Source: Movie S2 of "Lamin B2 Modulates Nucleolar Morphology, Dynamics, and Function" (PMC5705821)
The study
The authors deplete the nuclear lamina protein lamin B2 with siRNA in human DLD-1 colorectal cancer cells and ask whether it matters for the nucleolus. Nucleolin is a nucleolar protein. Actinomycin D (Act D) blocks RNA polymerase I and so perturbs the nucleolus.

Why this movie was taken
Live confocal imaging was used to follow nucleolin over time in Act D-treated control and lamin B2-depleted cells. The file number suggests a lamin B2-depleted cell, but the file has no descriptive caption and the frames do not name the treatment, so a control siRNA cell (Movie S1) cannot be excluded. Green is GFP-nucleolin, shown as a single 3D Imaris view of one nucleus inside a grid box. Z-stacks were taken about every 1.3 min. The printed clock (h:min:s) runs from 0:00:00 to 0:32:29; how its zero relates to Act D addition is not stated. Some frames are repeats. Scale bar 5 µm. The colour bar is a time scale.

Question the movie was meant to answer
How does the distribution of nucleolin in the nucleus behave over time under Act D in this condition?

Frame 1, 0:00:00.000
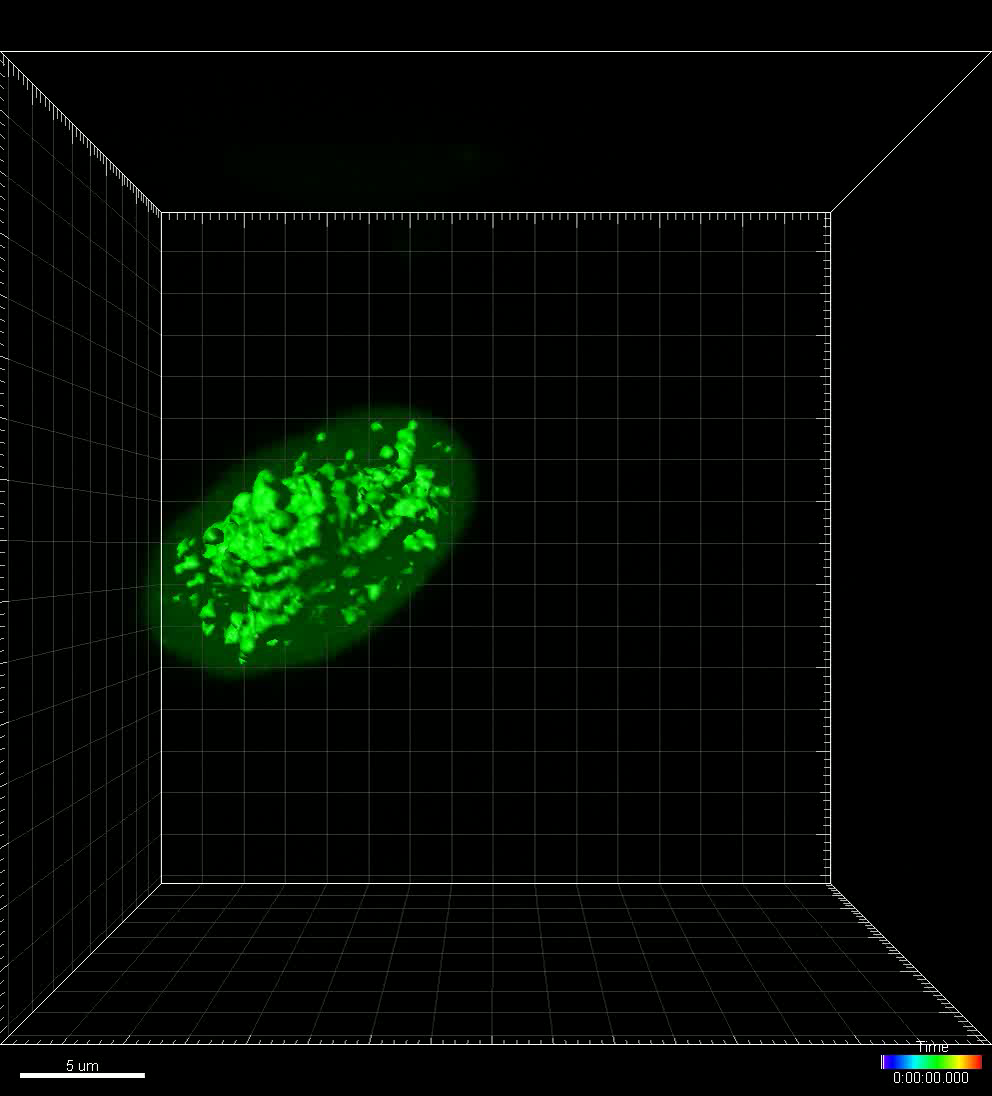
The nucleolus is the nucleus's ribosome factory, a membraneless condensate that forms around ribosomal gene arrays. There, RNA polymerase I makes pre-rRNA, which is processed and assembled into ribosomal subunits. Nucleolin binds nascent pre-rRNA and helps with its transcription and processing. It also exchanges continuously with the nucleoplasm, so its distribution depends on how much RNA is there to hold it. Act D intercalates into DNA and stalls polymerase I. The outcome varies in other work: nucleoli segregate, nucleolin relocates within HeLa nuclei (PMC3819286), and in DLD-1 cells with no stated lamin depletion GFP-nucleolin forms nucleoplasmic speckles after four hours of drug (PMC6165600). Lamin B2, part of the meshwork lining the inner nuclear envelope, might influence nucleolar integrity directly or through chromatin anchoring. The experiment asks whether losing it changes nucleolin's response to the drug.

At clock zero, this oval nucleus, roughly 15 µm long, holds nucleolin in two pools: a faint one filling the nucleoplasm and a concentrated one in irregular bodies. The largest is a lobed, pitted mass toward one end, with a looser cluster toward the other and many small pieces between and around them. Nucleolin is therefore neither confined to a few smooth nucleoli nor fully dispersed. This may be a drug response already under way, an effect of lamin B2 loss, or partly thresholded surface rendering, which can break up a continuous body; one frame cannot tell.

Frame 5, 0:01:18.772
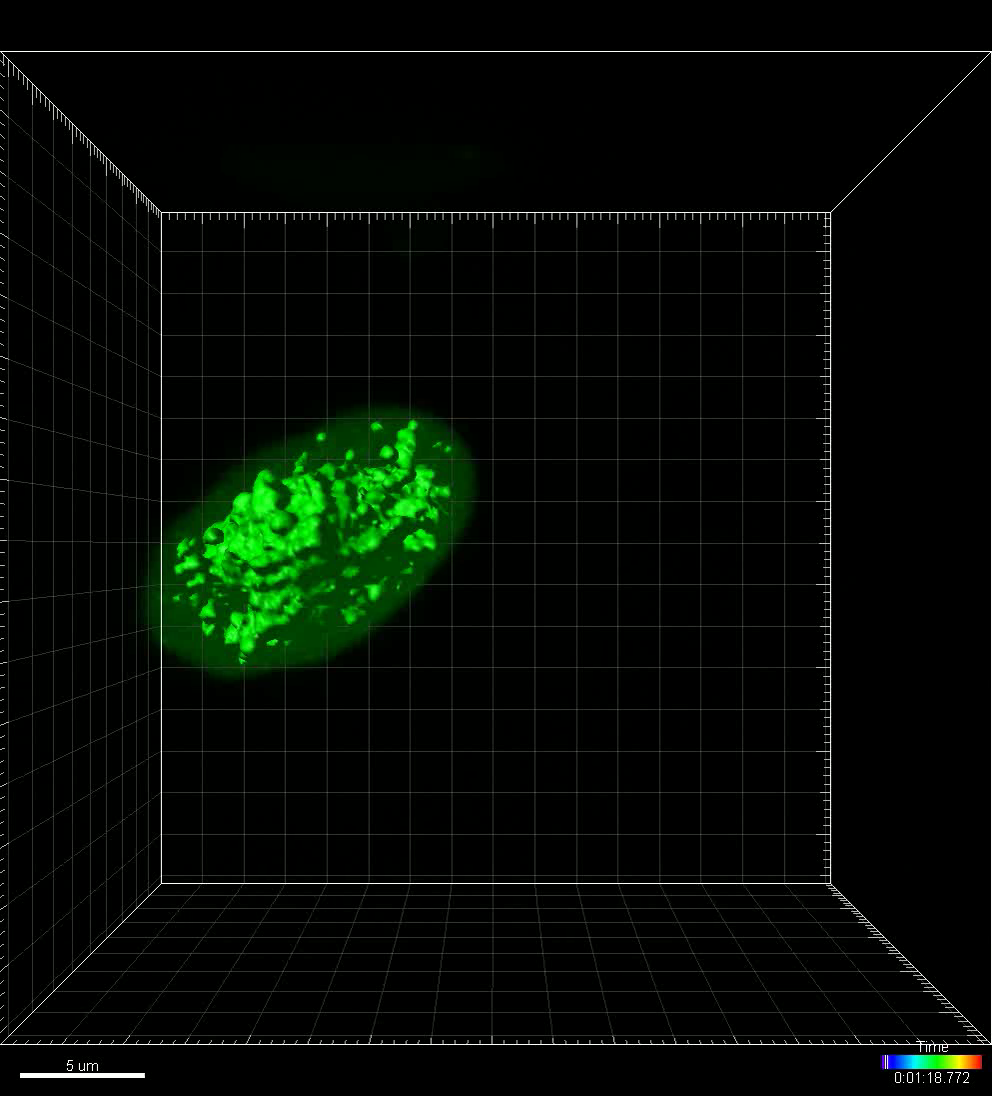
Nucleolin shows no resolvable redistribution over this first 79 seconds. The lobed mass, the looser cluster toward the other end and even the smallest fragments keep the same outlines and positions, and the nucleoplasmic pool stays similarly faint. There is no sign yet of the bodies rounding up, fusing or shedding nucleolin.

This should not be read as proof of a rigid or drug-resistant nucleolus. The interval is only about one z-stack period, and such exact repetition of tiny pieces suggests that the same rendered stack is being shown again. Even a real standstill would not mean that the molecules are fixed: photobleaching studies in other cells show nucleolar proteins exchanging with the nucleoplasm within seconds to minutes, so a body can keep its shape while its nucleolin turns over. The cause of the fragmented starting pattern therefore remains open.

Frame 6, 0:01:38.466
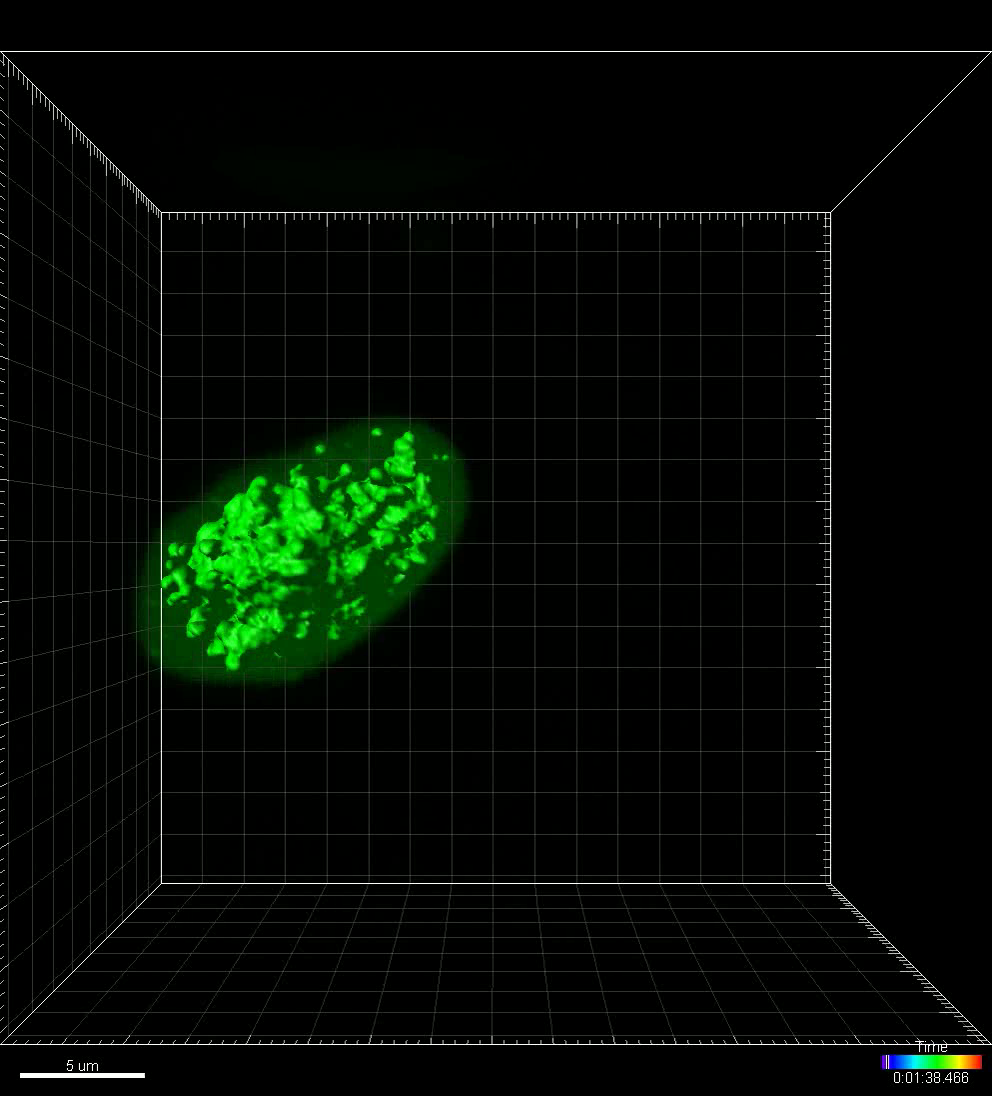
Nucleolin keeps its overall layout but changes in local detail, the first visible reshaping in the movie. The large mass loses its smooth lobes and becomes more irregular, and the looser cluster breaks into more distinct pieces. Below the large mass, narrow strips give way to a chunkier clump. The rod and isolated dots near the opposite end can still be recognised, having moved a fraction of a micrometre roughly along with the nuclear outline, so much of their motion is probably whole-nucleus drift or slight rotation.

Landmarks persisting while surfaces change would fit bodies held in place by ribosomal genes and surrounding chromatin while their edges remodel and nucleolin exchanges. Small intensity changes crossing a render threshold, or movement during the z-scan, could also create or erase such pieces. The nucleoplasmic pool does not clearly brighten, so there is no evidence yet of bulk nucleolin release. The change also supports the earlier suspicion that the first frames repeated one stack.

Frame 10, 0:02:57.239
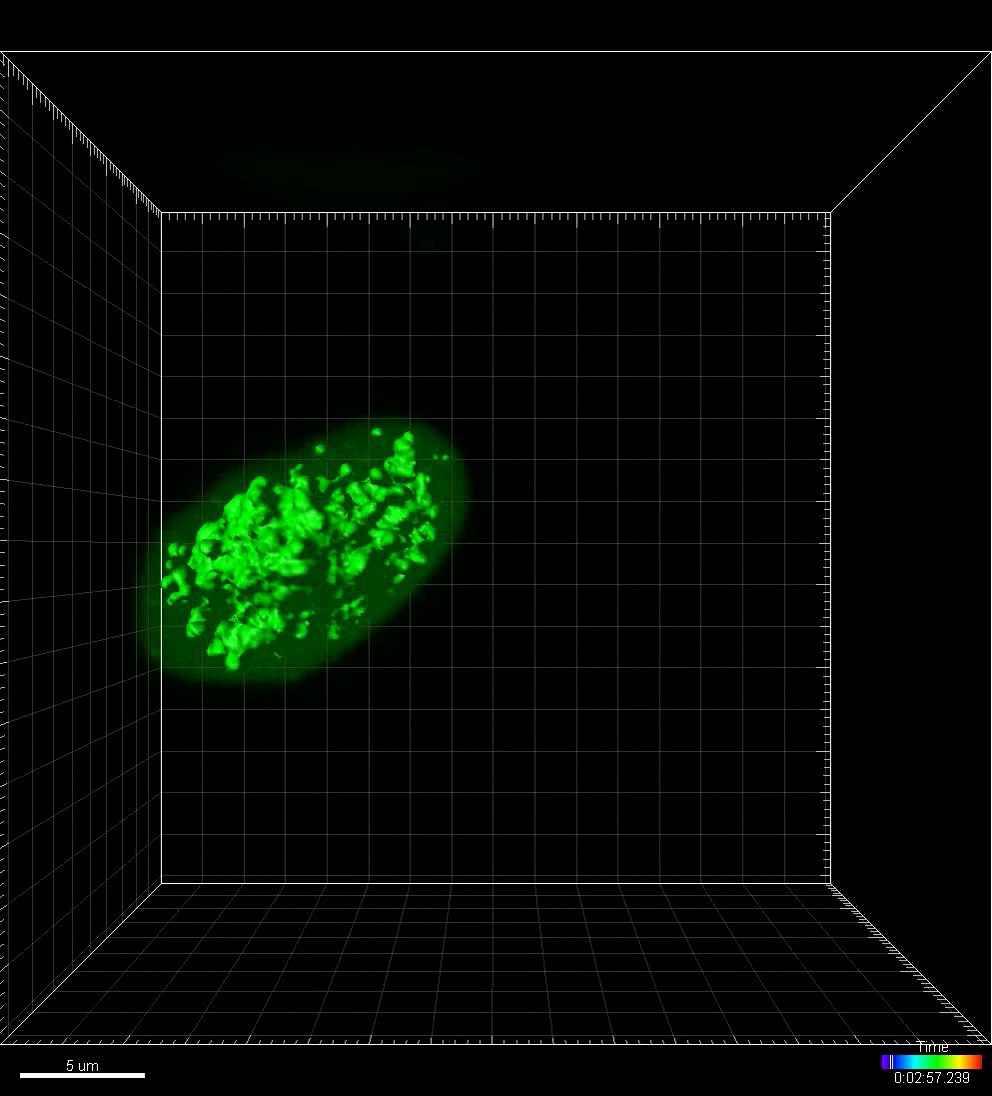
Nucleolin shows no new redistribution here. From 1:38 to 2:57 the large irregular mass, the looser cluster, the clump below and even the smallest dots keep the same shapes and positions, and the nucleoplasmic pool stays equally faint. Because the match is exact in every intermediate frame, this is most likely one stack shown repeatedly, so it says nothing about whether the nucleolus has stabilised or whether Act D has stopped acting.

The repeat does help with timing. The reshaping at 1:38 appeared within one 20-second clock step, but it probably separates two stacks taken more than a minute apart. Nucleolin therefore had that longer time to exchange and the bodies' edges to remodel, and no sudden rearrangement needs to be invoked. With only two distinct states seen so far, a directional drug response cannot yet be told from ordinary fluctuation or rendering differences.

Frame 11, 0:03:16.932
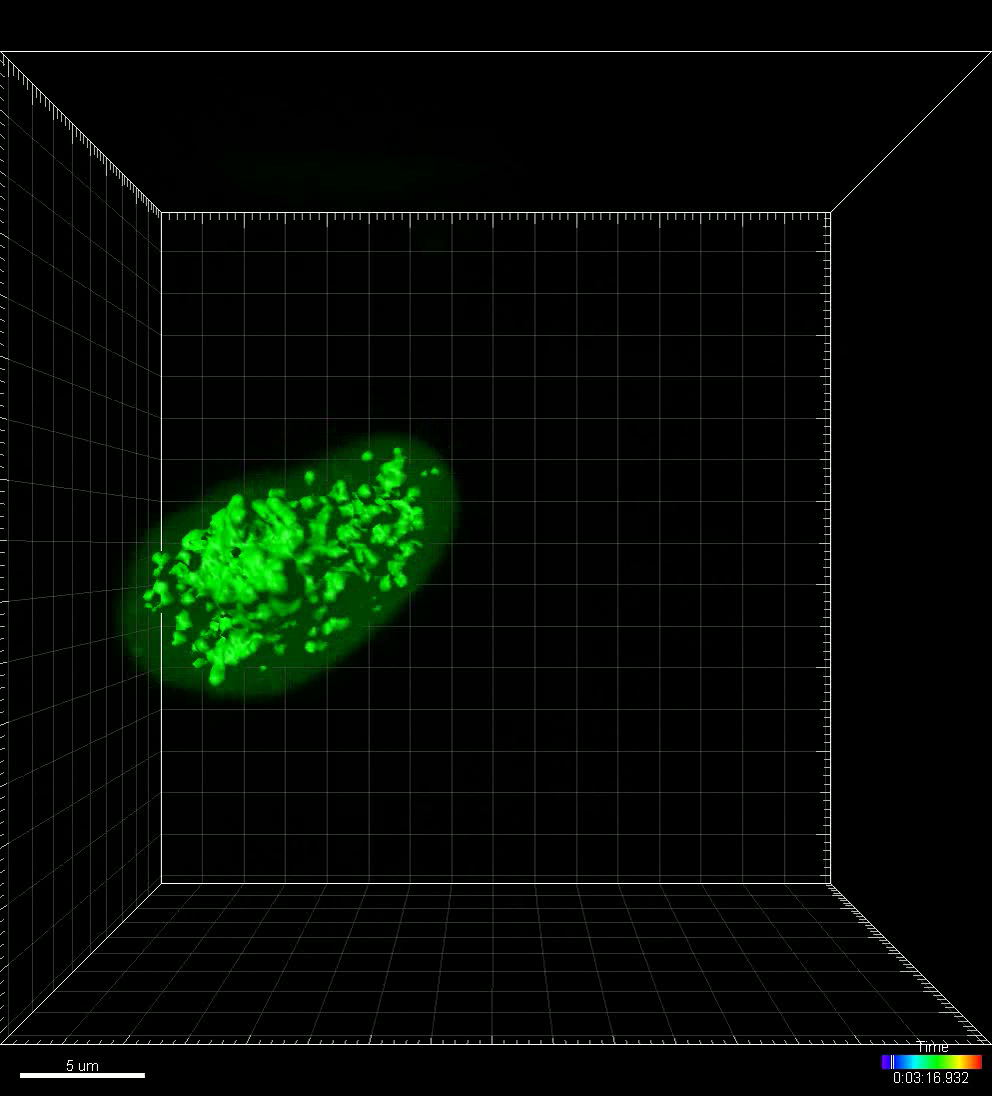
Nucleolin's bodies travel with the nucleus while their local shapes keep changing. The nuclear outline, the rod, the paired dots at the far end and the lowest clump all shift in nearly the same direction by about 0.7 to 1 µm, so most of this movement is drift of the nucleus or cell. The two isolated dots near the upper margin move slightly farther than the rod, which could reflect slight nuclear rotation or local chromatin motion.

Within that frame, the middle of the large mass becomes more continuous around one remaining pit, the clump below becomes slimmer, and specks beside it are replaced by a short rod. This third distinct state weakens the idea of steady fragmentation: joining and breaking up occur in different places, as expected from fluctuating edges or threshold effects. The bodies remain numerous and irregular, and the nucleoplasmic pool does not clearly brighten, so there is still no sign of compact rounding or bulk nucleolin release.

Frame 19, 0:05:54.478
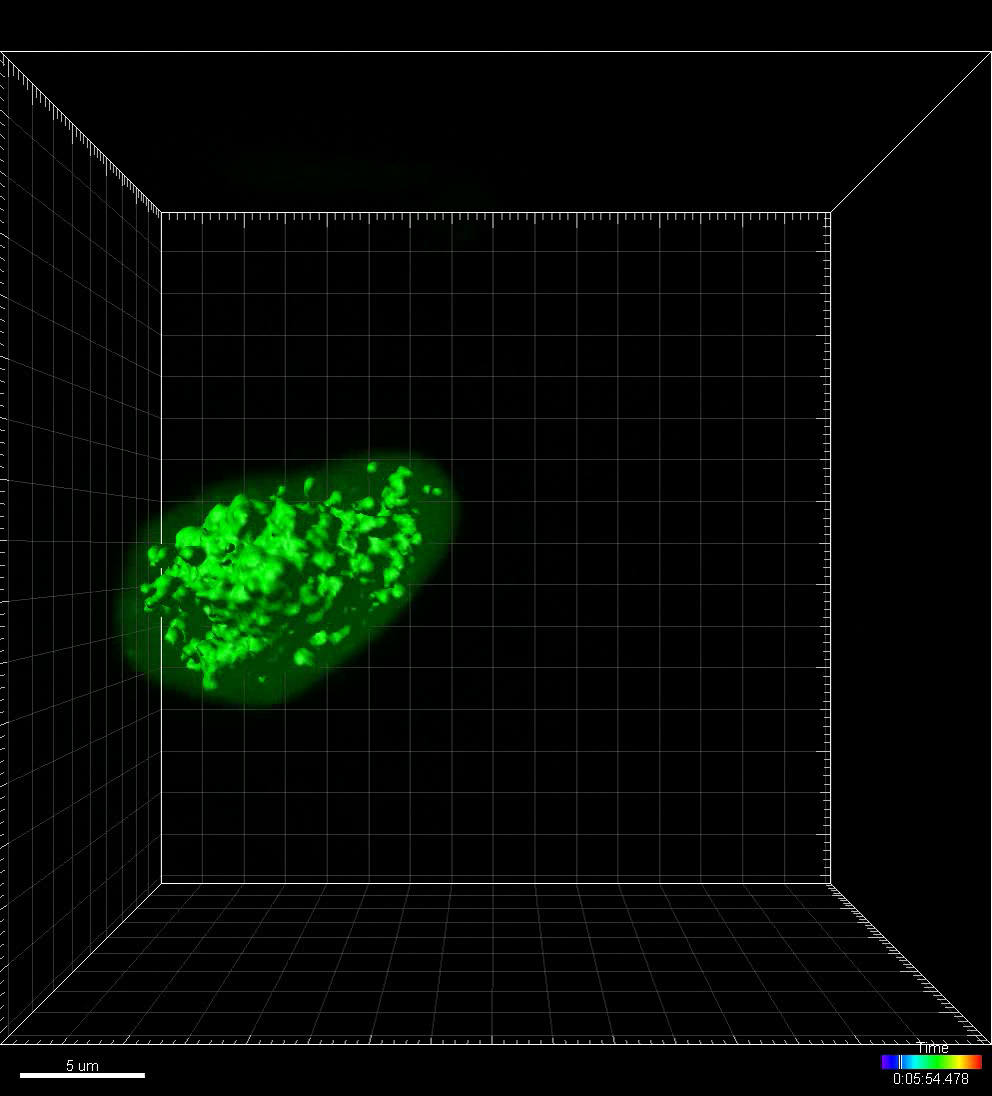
Nucleolin's bodies are carried round as the nucleus turns by a few degrees, and their surfaces are remodelled again. The paired dots at the far end move about 0.8 µm, while bodies at the opposite end move much less and in other directions. That pattern strengthens the earlier suggestion of rotation, though some nuclear deformation could contribute. The bodies keep their relative order, so they are probably held within the surrounding chromatin rather than wandering freely.

Locally, the large mass gains smoother, rounded lobes around a wider gap near its outer end, and a larger rounded body appears beside the short rod. Coalescence or local nucleolin gain could produce this, but so could the turn, by showing the surfaces from a new angle. Many irregular pieces persist and the nucleoplasmic pool stays similarly faint, so whole-nucleolus compaction or bulk release is still not evident. All the change falls in the single clock step from 4:36 to 4:55, probably one new stack, so its true speed is unresolved.

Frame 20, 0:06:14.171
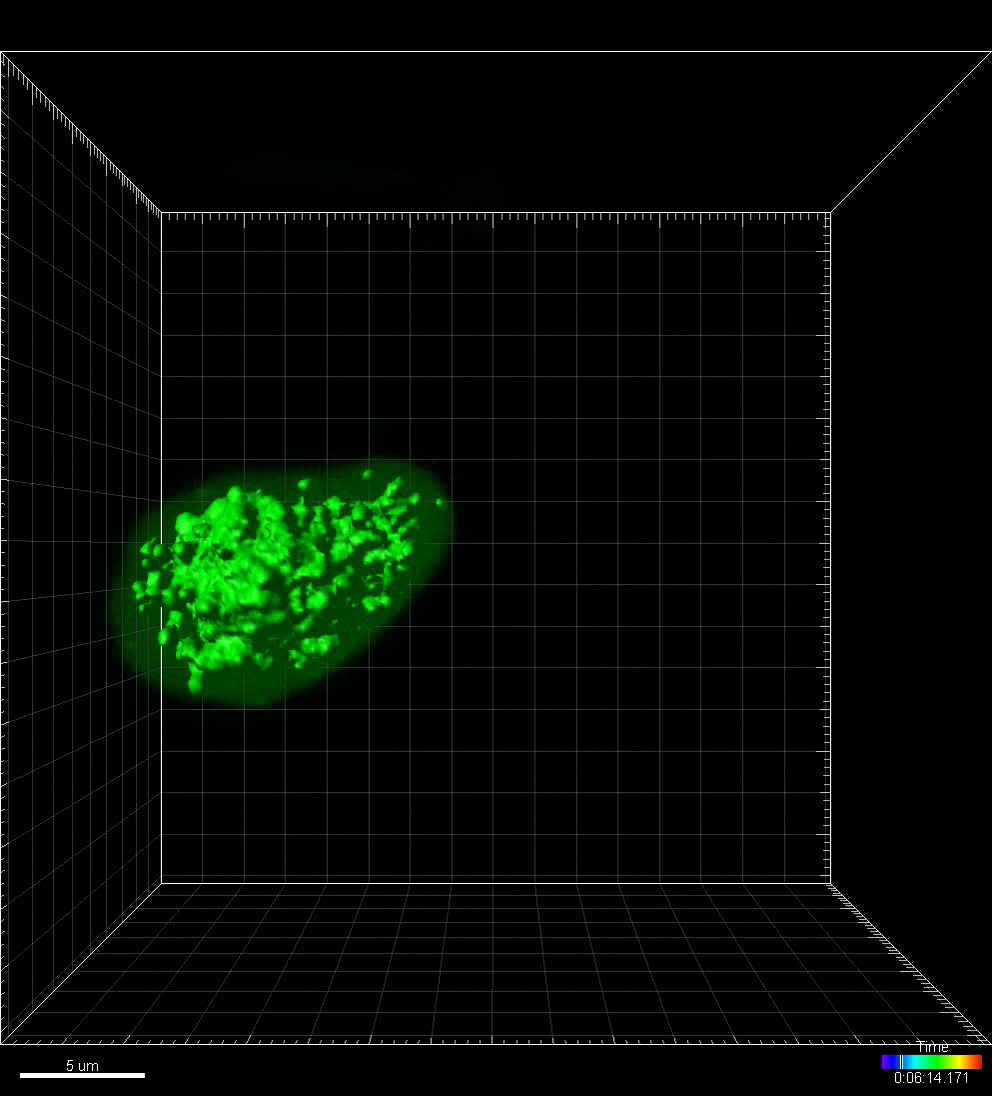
The nucleus turns again by roughly three degrees while drifting slightly, carrying nucleolin's bodies with it. Bodies at opposite ends shift in opposing directions across the long axis, and the lowest clump's tip moves about 0.6 µm, more than the isolated dot near the opposite margin. This strengthens the rotation reading and fits bodies embedded in chromatin that turns as a unit.

Against that shared motion, nucleolin's local changes go both ways. The separate bodies beside the lower clump now form one joined clump, and the lower clump itself is chunkier. In the looser cluster, by contrast, the elongated rod has shrunk into smaller pieces and gaps have opened. Edge remodelling, local fusion or nucleolin exchange could do this, as could a changed viewing angle or render threshold. The large mass persists with its pit, and the nucleoplasmic pool does not clearly brighten, so neither net compaction nor bulk release is evident. This again is probably one new stack, so the 20-second step is not the true speed.

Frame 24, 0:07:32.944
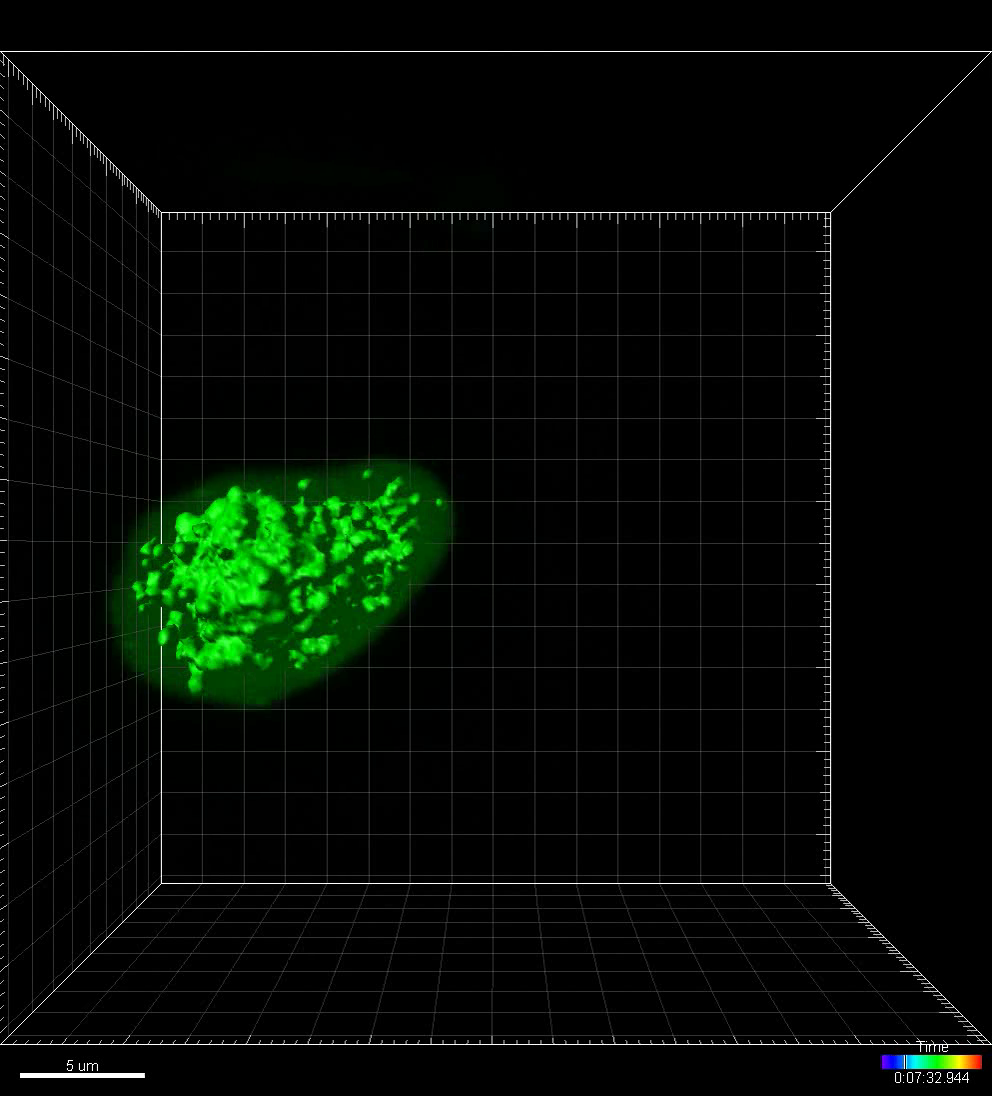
Nucleolin shows no new redistribution between 6:14 and 7:33. The pitted large mass, the joined clump beside the lower one, the fragmented looser cluster and even the isolated dots keep the same outlines and positions, and the nucleoplasmic pool stays equally faint. The nucleus also stops turning and drifting in every frame of this interval. A living nucleus that had just been moving would be unlikely to freeze so exactly, so this is most likely the same stack held again, not a pause in nuclear motion or a nucleolus that has settled.

The evidence so far therefore amounts to about five distinct states, spaced roughly 80 to 100 seconds apart on the clock. Across them, nucleolin's bodies have joined and broken up locally while staying numerous and irregular, with no consistent trend toward rounding or release. That leaves Act D's effect here unresolved, especially as the time since drug addition is unknown.

